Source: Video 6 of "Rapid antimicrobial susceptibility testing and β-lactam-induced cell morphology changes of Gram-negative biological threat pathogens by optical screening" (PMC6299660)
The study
The authors use an automated optical screening instrument (oCelloScope) to take time-lapse images of Gram-negative biothreat bacteria in broth, with and without antibiotics, and test whether it can be used for antimicrobial susceptibility testing and for watching the cells.

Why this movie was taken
It is a no-drug reference for Burkholderia pseudomallei 1651 (Bp1651), a wild-type human isolate classed by conventional testing as resistant to ceftazidime, amoxicillin-clavulanic acid, imipenem, trimethoprim-sulfamethoxazole and doxycycline. Cells are in cation-adjusted Mueller Hinton broth with TES at 35 °C, in a flat-bottom 96-well plate. Right: greyscale image of the well, no stain or fluorescent marker. Left: the instrument's plot for well C1 of the SESA Normalized value, computed from the total surface area detected as bacteria by contrast with the background, against elapsed time (hh:mm). The plot runs from 0 to about 12.2 h; 74 frames suggest about 10 min per frame, though the methods state readings every 20 min. No scale bar.

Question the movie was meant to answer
How does this strain look and behave over time in broth without antibiotic, in cell number, cell shape and arrangement?

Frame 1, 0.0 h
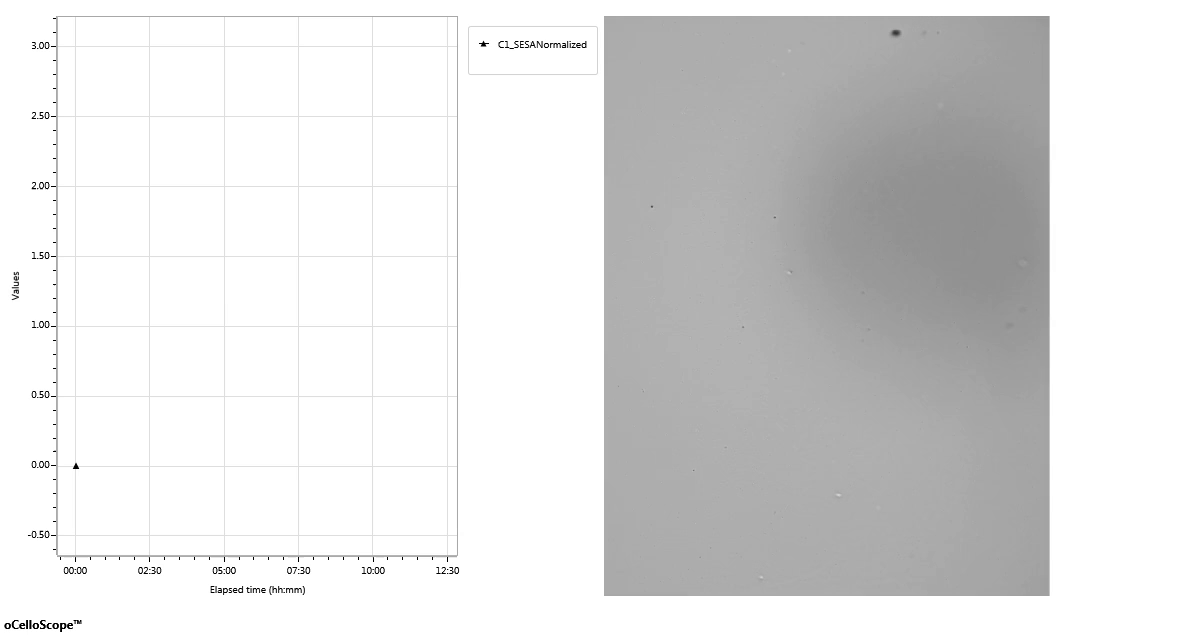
Burkholderia pseudomallei, the soil bacterium that causes melioidosis, is a short, flagellated Gram-negative rod, here newly placed in rich, drug-free broth at 35 °C. Each rod normally elongates by inserting peptidoglycan into its side wall, then FtsZ and the septal enzymes, including PBP3, divide it at midcell. From other work, ceftazidime acts on PBP3 and makes cells filament; Bp1651 resists it largely through altered, overproduced PenA β-lactamase (PMC6045580), yet still filaments for a time at sub-inhibitory doses (PMC7364477). None of that is challenged here. This well shows how Bp1651 grows, divides and arranges itself when wall synthesis, folate synthesis and translation are all free to run, so that drug-induced changes can be recognised against it.

At time zero the population is very sparse. Only scattered specks are visible, and some may be debris rather than cells; none can be resolved as a rod, and no chains or clusters are apparent. The broad shadow is probably uneven illumination, not growth. SESA sits at 0.00, its starting reference, so it does not mean the well is empty. The inoculated cells are probably adjusting their ribosomes and metabolism to fresh medium, the lag phase, but one frame cannot show this. SESA will report bacterial area, so elongation and division could both raise it.

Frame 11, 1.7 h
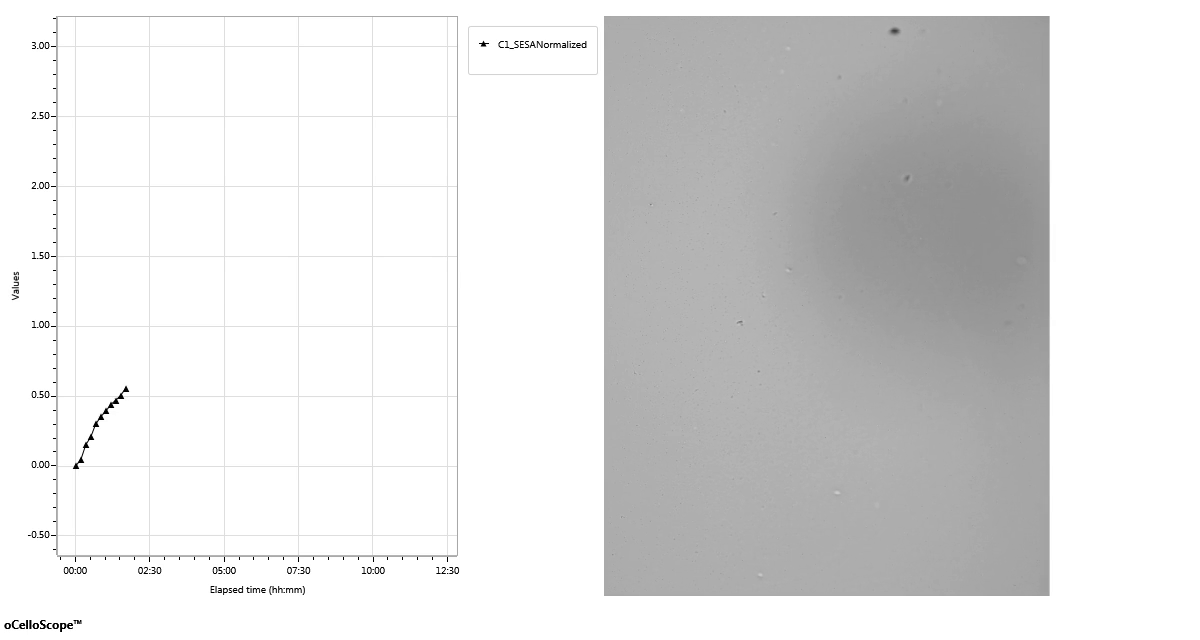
Bp1651 cells are arriving in the imaged layer and have probably begun to grow, because fine specks have multiplied across the well while their size has not increased. In the best-focused part their number rises several-fold from the first frame, and SESA climbs from 0.00 to about 0.30 in 40 min, then more slowly to about 0.55. SESA follows the base-10 logarithm of the speck-covered area, so this is about 3.5 times the starting area. The first 40 min would need a doubling every 40 min, without lag and faster than the 46 min reported for another strain at 37 °C (PMC6004011). Settling of suspended rods is a better explanation. In a companion well, imipenem-treated B. mallei shows a similar early rise before falling, so sustained growth is not required for it.

Larger particles also settle: two dark bodies appear during the first 80 min and then stay in place. Most fine specks change position between readings, as expected of free cells. Specks near the resolution limit cannot show rods or septa, but a rise in number at constant size argues against elongation as the main cause.

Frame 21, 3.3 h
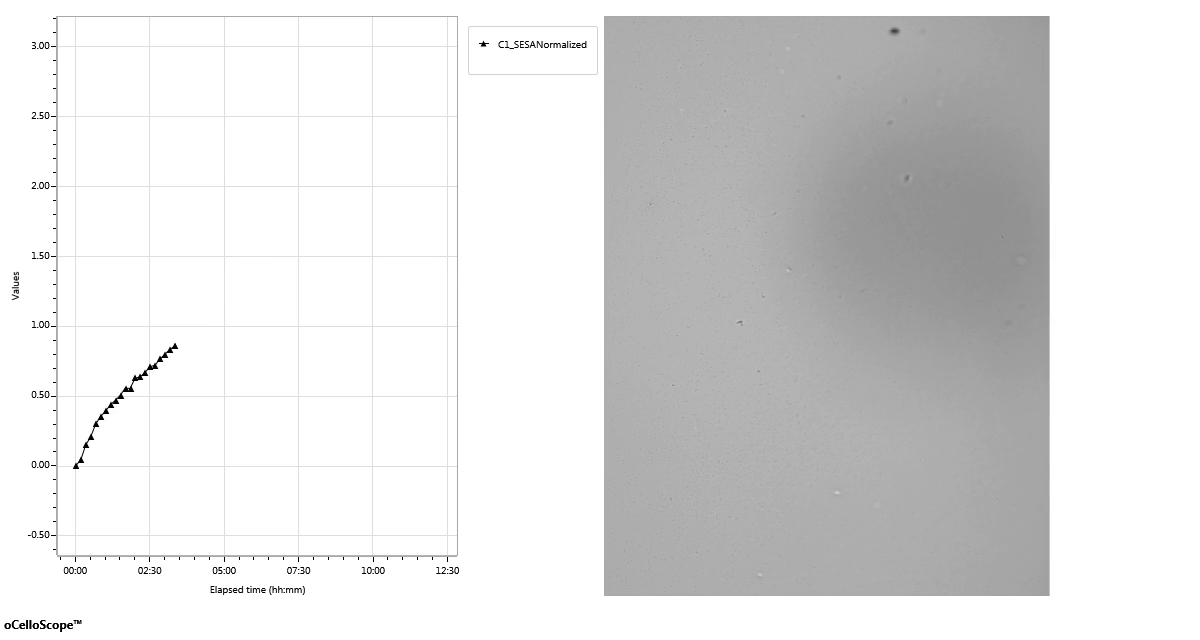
Bp1651 is multiplying: the number of fine specks roughly doubles between 1.7 and 3.3 h while each speck stays the same size. SESA climbs from about 0.55 to 0.86, and on its logarithmic scale this is also a doubling of detected area, at about one per 1.6 h. Number and area therefore rise together, as expected if side-wall growth is followed promptly by FtsZ- and PBP3-dependent division and the daughters part. Cells that grew without dividing would add area through longer objects, as ceftazidime-treated B. pseudomallei ATCC 23343 does by this time in a companion well. Settling may still contribute, but it should taper off and this rise does not; its brief flat steps are too small to mark separate biological phases.

The larger fixed bodies have not grown. A viable cell at 35 °C in rich broth would probably have divided by now, so these are more likely debris, some of which landed after filming began. Individual rods and septa remain below resolution, but no filaments, long chains or clusters appear.

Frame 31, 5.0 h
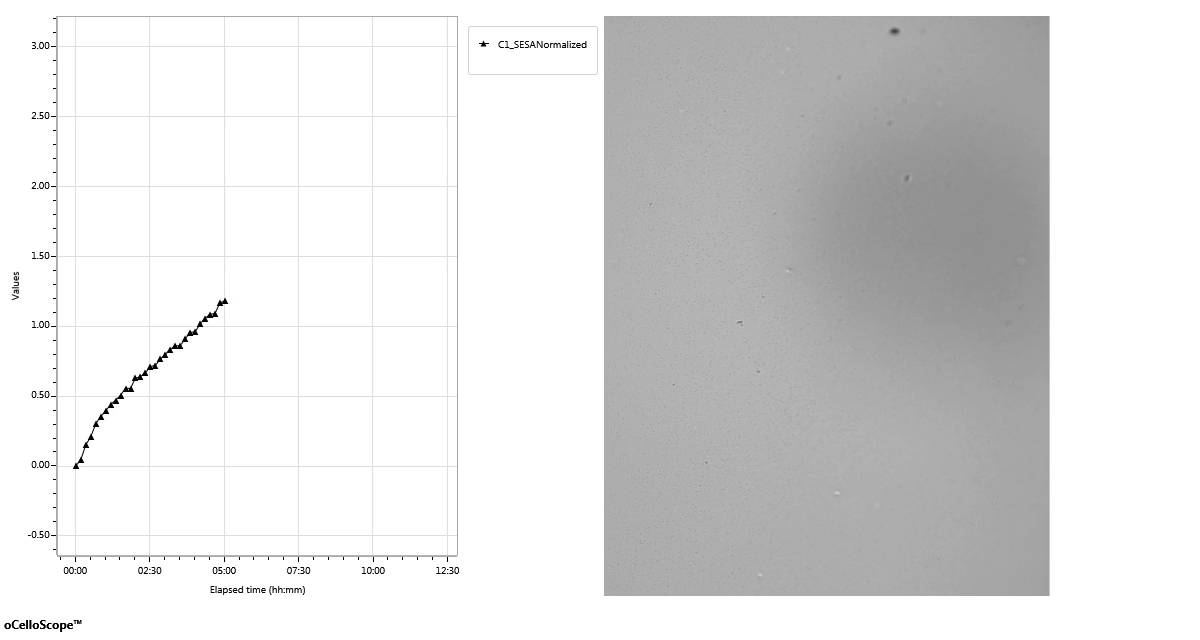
Bp1651 keeps multiplying exponentially as small, separate cells. Fine specks again more than double in number, with no increase in size, and the broth looks clearly grainier where focus is best. SESA goes from about 0.86 to 1.18, still close to 0.2 per hour, which on its logarithmic scale is a doubling about every 1.5 to 1.6 h; short pauses are no bigger than reading-to-reading scatter. Another strain in LB doubled in 46 min at 37 °C and 90 min at 30 °C (PMC6004011), so this is slow for the temperature. An unshaken well may supply oxygen poorly, or resistance may cost this isolate some speed; the movie tests neither.

Five hours in, settling is an increasingly poor explanation. Constant speck size argues that septation keeps pace with elongation, although rods and septa remain unresolved. No filaments, long chains or clumps stand out, whereas the drug-free reference strain ATCC 23343 already forms larger dark objects by this age in a companion well. The larger fixed bodies remain unchanged, which further supports debris.

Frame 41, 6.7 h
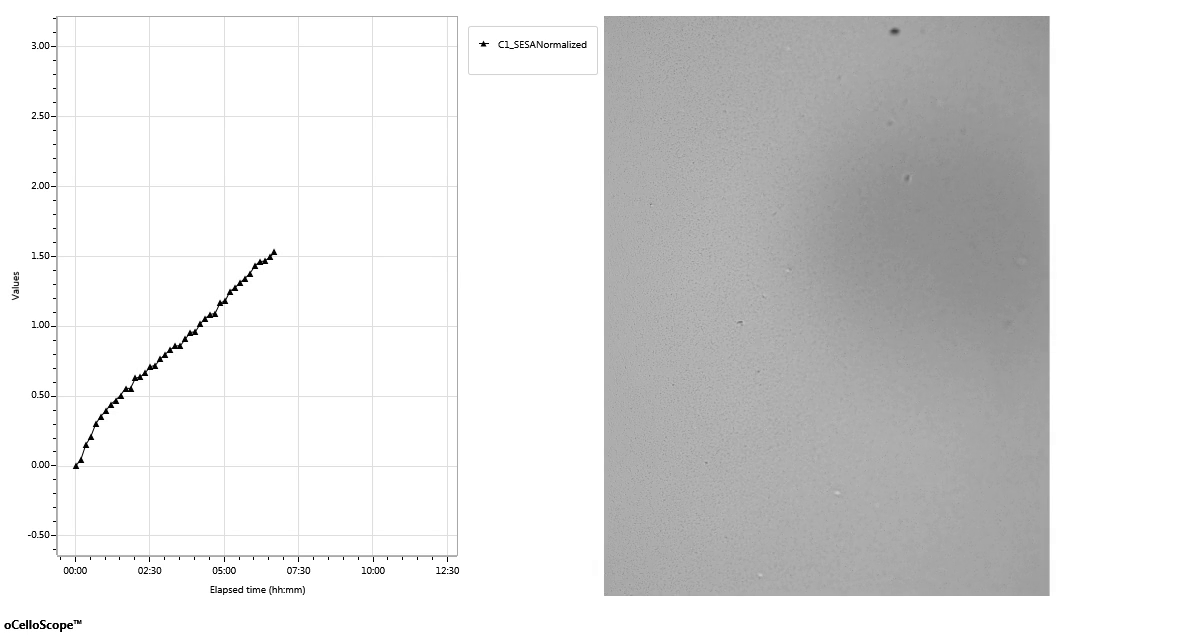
Bp1651 is still growing, and the population is building up as dispersed, free cells rather than around a few founders. The best-focused part of the well carries a denser, fine grain than at 5.0 h, with nearly twice as many specks, spread evenly along its length; the larger fixed bodies are unchanged. SESA rises from about 1.18 to 1.53 (about 0.21 per hour), a little over a doubling of area. It is slightly faster until about 6 h and slower afterwards, a difference too small and brief to call a new phase. The broth also begins to pass slightly less light, about 1 to 2 per cent, as cells accumulate through its depth.

The absence of a plateau suggests that nutrients and oxygen are not yet strongly limiting, so ribosome production, wall synthesis and septation can probably keep pace with one another. The grain pattern is almost entirely rearranged from one reading to the next while fixed bodies keep their places. Daughters therefore separate and move, by flagellar swimming or drift, instead of staying together as microcolonies. Specks are now close enough to merge, so individual rods and septa remain unresolved.

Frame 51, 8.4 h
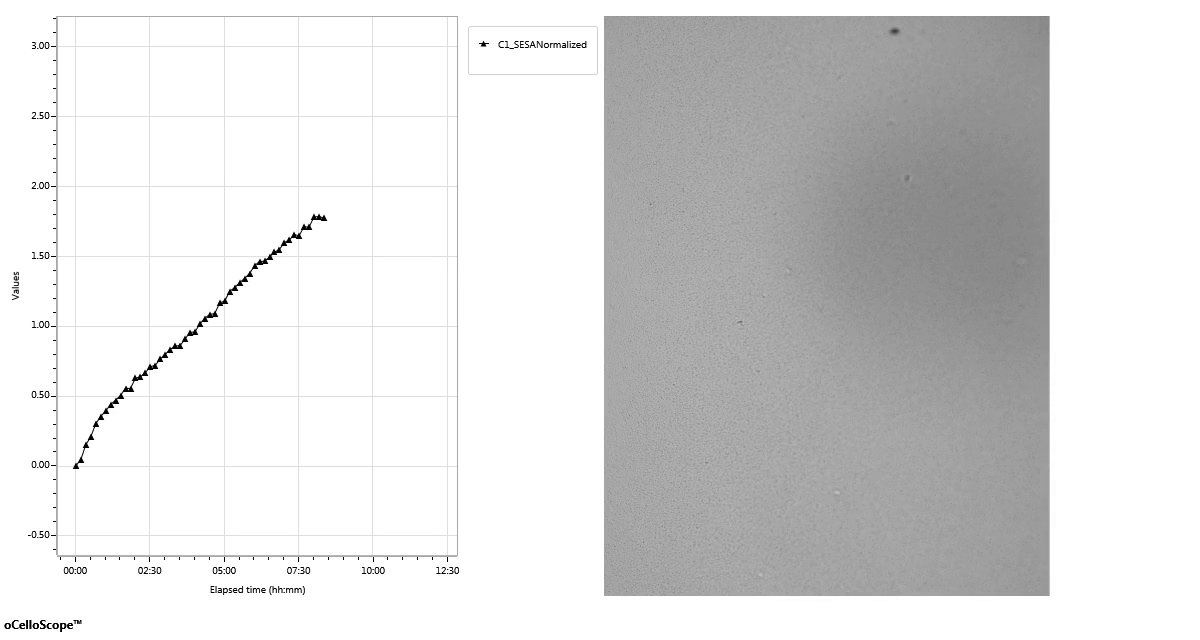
Bp1651 keeps adding biomass as small, scattered cells, although the detected area may be starting to ease. SESA goes from about 1.53 to 1.71 by 7.9 h, jumps to about 1.78 at 8.0 h, then stays level for the last three readings. That pause is hardly longer than earlier ones, so it does not by itself show entry into stationary phase. Meanwhile the lit broth darkens clearly, passing about 5 per cent less light than early in the run against 1 to 2 per cent at 6.7 h. Cells through the whole depth scatter that light, so total biomass is probably still rising fast. Companion wells in which growth is blocked do not darken.

Crowding is therefore a strong explanation for any easing: neighbouring specks now merge, and overlapping cells add less detectable area even while they divide. Oxygen could also begin to limit, since dense aerobic cells in an unshaken well may respire it faster than it diffuses in.

The grain is denser and still rearranges between readings, so daughters are separating and moving. No filaments, long chains or aggregates emerge, which fits septation keeping pace with elongation, though individual rods remain unresolved.

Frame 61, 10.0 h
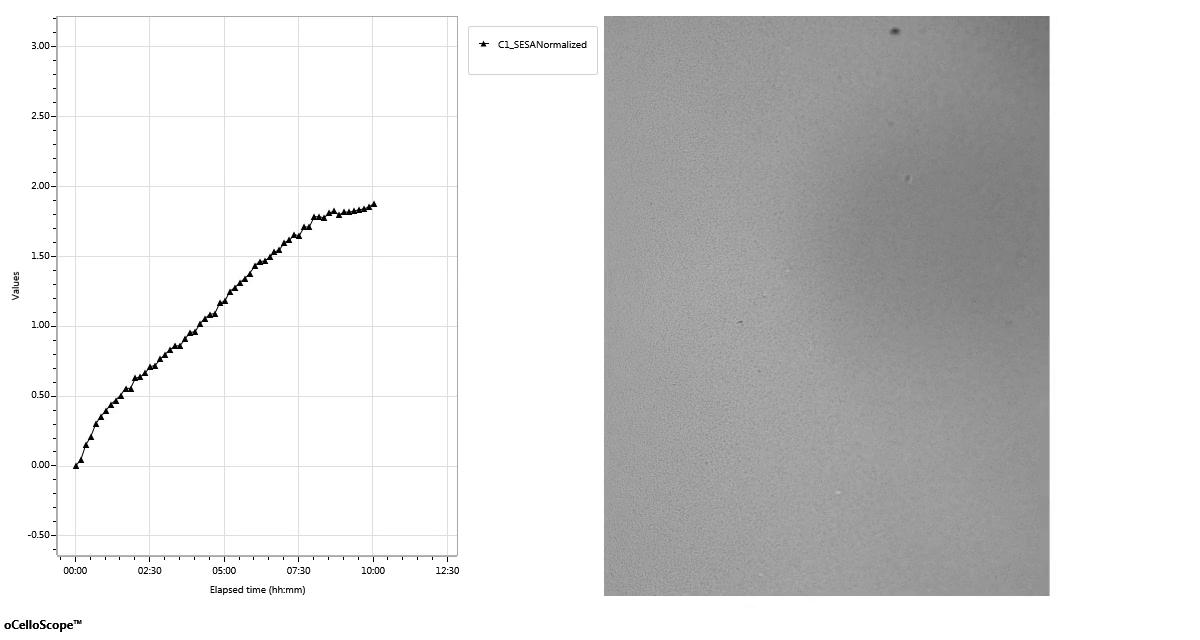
Bp1651 now adds detectable area only slowly, yet its total biomass probably still rises substantially. SESA moves from about 1.78 to 1.87 in 1.6 h, near 0.06 per hour against the earlier 0.2. It dips slightly near 8.9 h, then creeps upward, so the pause at 8.4 h was the start of a lasting break in this measure. Over the same interval the lit part of the well goes on darkening, and its loss of light roughly doubles from about 5 to 10 per cent. More cells through the depth would do this without adding much separate area, because new cells overlap old ones. In the companion drug-free well of strain ATCC 23343, SESA levels near 2.1 while the broth keeps darkening strongly, so the area count can saturate ahead of growth.

A real slowdown may also have begun. Oxygen or preferred amino acids could be running short; in other bacteria, such limits raise (p)ppGpp, which cuts ribosome synthesis and delays division.

Cells remain dispersed, with no visible filaments, long chains or clumps. A new dark corner darkens more than the rest, so a changed liquid surface or lighting probably adds to it; a surface pellicle is possible but unproven.

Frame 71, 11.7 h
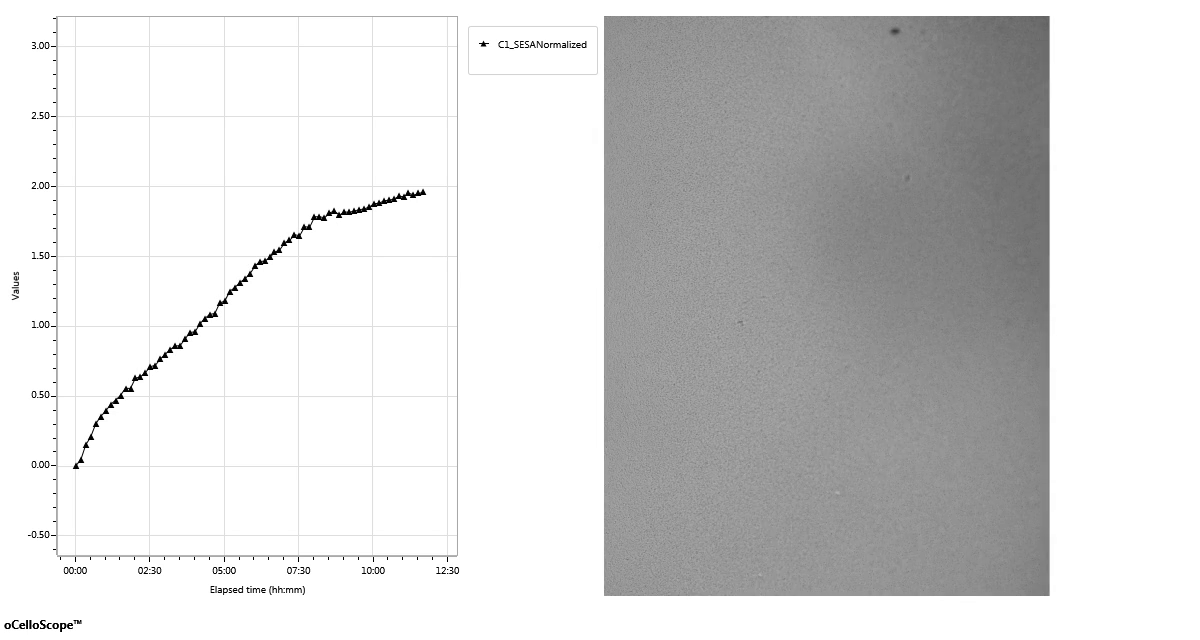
Bp1651 continues its slow late rise without reaching a full stop: SESA goes from about 1.87 to 1.96, still near 0.055 per hour, and the small wobble after 11.2 h is only scatter. On SESA's logarithmic scale, apparent doubling of area has stretched from about 1.6 h to over 5 h. The loss of light in the lit broth also grows less steeply now, from about 10 to 13 per cent, after doubling over the preceding interval. Because this second measure does not depend on telling cells apart, it suggests that growth itself is easing as oxygen or easily used amino acids run short, with crowding exaggerating the slowdown in area.

The lit part of the well keeps a fine grain that rearranges between readings, with no visible filaments, long chains or clumps. Cells therefore probably still separate after septation, which is the drug-free pattern to compare with treated wells, although single rods remain unresolved.

The darkness at the well's edge has gradually spread and now merges with the older shadow. Its smooth, out-of-focus look suggests a changing liquid surface or condensation. A surface pellicle, reported in static cultures of the relative B. glumae (PMC6978641), remains possible but unproven.

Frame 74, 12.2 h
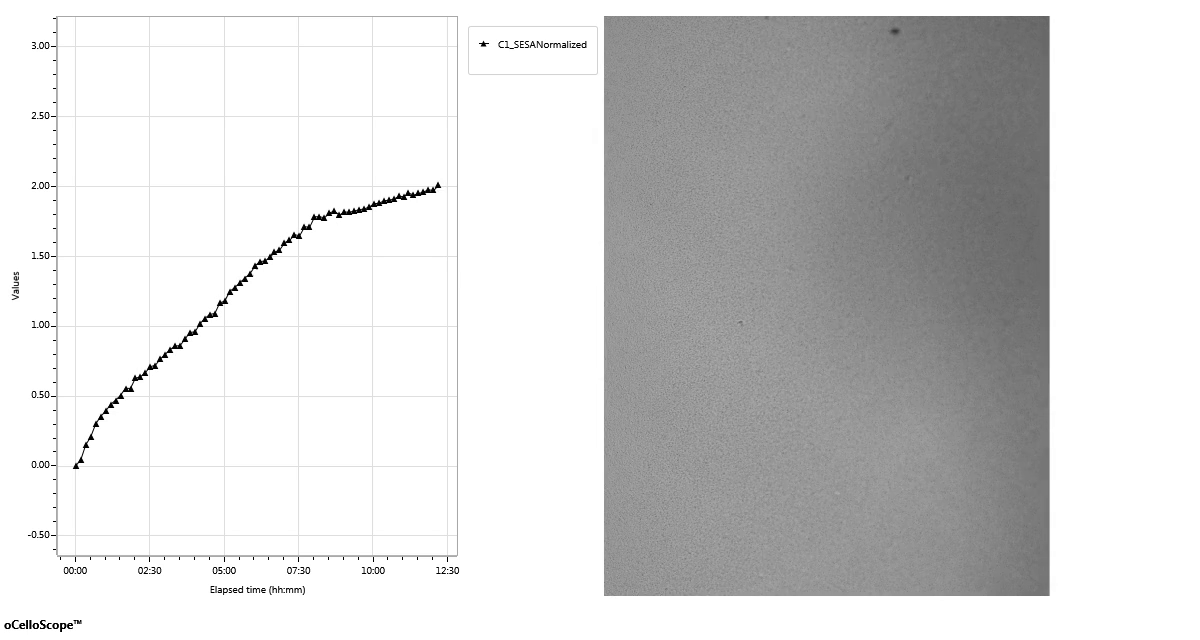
Bp1651 ends the recording still adding detectable area slowly, with no sign of a true plateau, decline or lysis. SESA edges from about 1.96 to 1.98, then reaches 2.01 at the last reading; that final step is no larger than earlier scatter, so it does not show renewed growth. The lit broth passes about 14 per cent less light than early in the run, so biomass is still high and creeping upward. Slowing growth under oxygen or nutrient limitation is likely, with crowding able to hide further division.

Cells in the lit part of the well keep the same fine grain, but its pattern is new at every reading while the fixed bodies stay recognisable. The cells are therefore still loose and moving rather than bound in a mat at the imaged depth. A faint, blurred streak in the last frame is too brief to count as a filament or chain. The shadow's outline shifts within minutes, which fits a moving liquid surface or lighting, though a pellicle above the focal depth cannot be excluded.

Overall, undrugged Bp1651 probably multiplies as separating, dispersed small cells, exponentially until about 8 h and more slowly later. Detected area rose about 100-fold, including early settling. Rod shape and septa were never resolved.

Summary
Bp1651 makes biomass by inserting new wall along each rod, then normally divides at midcell through FtsZ and PBP3. With no drug in the broth, these steps should run freely. At 0 h the population was sparse, and SESA, which follows the logarithm of detected bacterial area, started at its 0.00 reference. SESA rose to about 0.30 within 40 min, probably helped by cells settling into the imaged depth; larger particles were seen to land in the first 80 min. It then climbed at about 0.2 per hour, from 0.55 at 1.7 h to 1.71 at 7.9 h, a doubling about every 1.6 h. Fine specks doubled in number from 1.7 to 3.3 h and more than doubled again by 5.0 h without getting larger, so growth and division best explain the rise. From about 8 h SESA rose only 0.06 per hour, reaching 2.01 at 12.2 h without a plateau or decline. The broth nevertheless kept darkening, by about 5 per cent at 8.4 h, 10 per cent at 10.0 h and 14 per cent at 12.2 h. Biomass therefore probably kept building while crowding hid new area, and growth itself eased later. Larger fixed bodies never grew and are probably debris.

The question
The movie answers most of it. Cell number very probably increases: specks of constant size multiply until about 5 h, then merge into a fine grain that fills the best-focused part of the well while SESA rises about 100-fold in area. Arrangement is clear at this scale: cells stay dispersed and evenly spread along that part, and their pattern is new at almost every reading, with no large clumps, long chains or obvious filaments. By contrast, drug-free ATCC 23343 forms dark clumps and ceftazidime-treated ATCC 23343 forms obvious filaments in companion wells, so such forms would have been seen. Later imaging by the same group likewise found no aggregation and 95% of drug-free Bp1651 cells at or below 5 µm after 4 h (PMC7364477). Shape is answered only that far: individual rods and septa are never resolved, so short chains or modest elongation would be missed. The shadowed and less focused part of the well is hard to judge.

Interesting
First, detected area rises immediately, with no flat lag. Cells may have been settling, or the inoculum may already have been active. I favour settling, with moderate confidence, because the earliest rise is faster than later growth and imipenem-treated B. mallei shows a similar early rise before falling. Parallel plate counts and a growth-arrested well of Bp1651 would separate them.

Second, the rise in area breaks at about 8 h, but the broth goes on darkening. Apparent doubling of area stretches from about 1.6 to over 5 h, whereas light loss roughly doubles between 8.4 and 10.0 h and slows only later. Crowding probably causes much of the early break and oxygen or nutrient limitation the later easing; confidence is high in the break and moderate in this split, because the spreading shadow could add to the darkening. Viable counts, optical density, dissolved-oxygen readings and added aeration would test it.

Third, cells rearrange between readings and form no microcolonies, so daughters separate and move, by swimming or drift. Confidence is high for dispersal and low for motility. High-magnification tracking of the wild type beside a *fliC* mutant would test swimming, and focusing through the well's depth would reveal any surface pellicle.

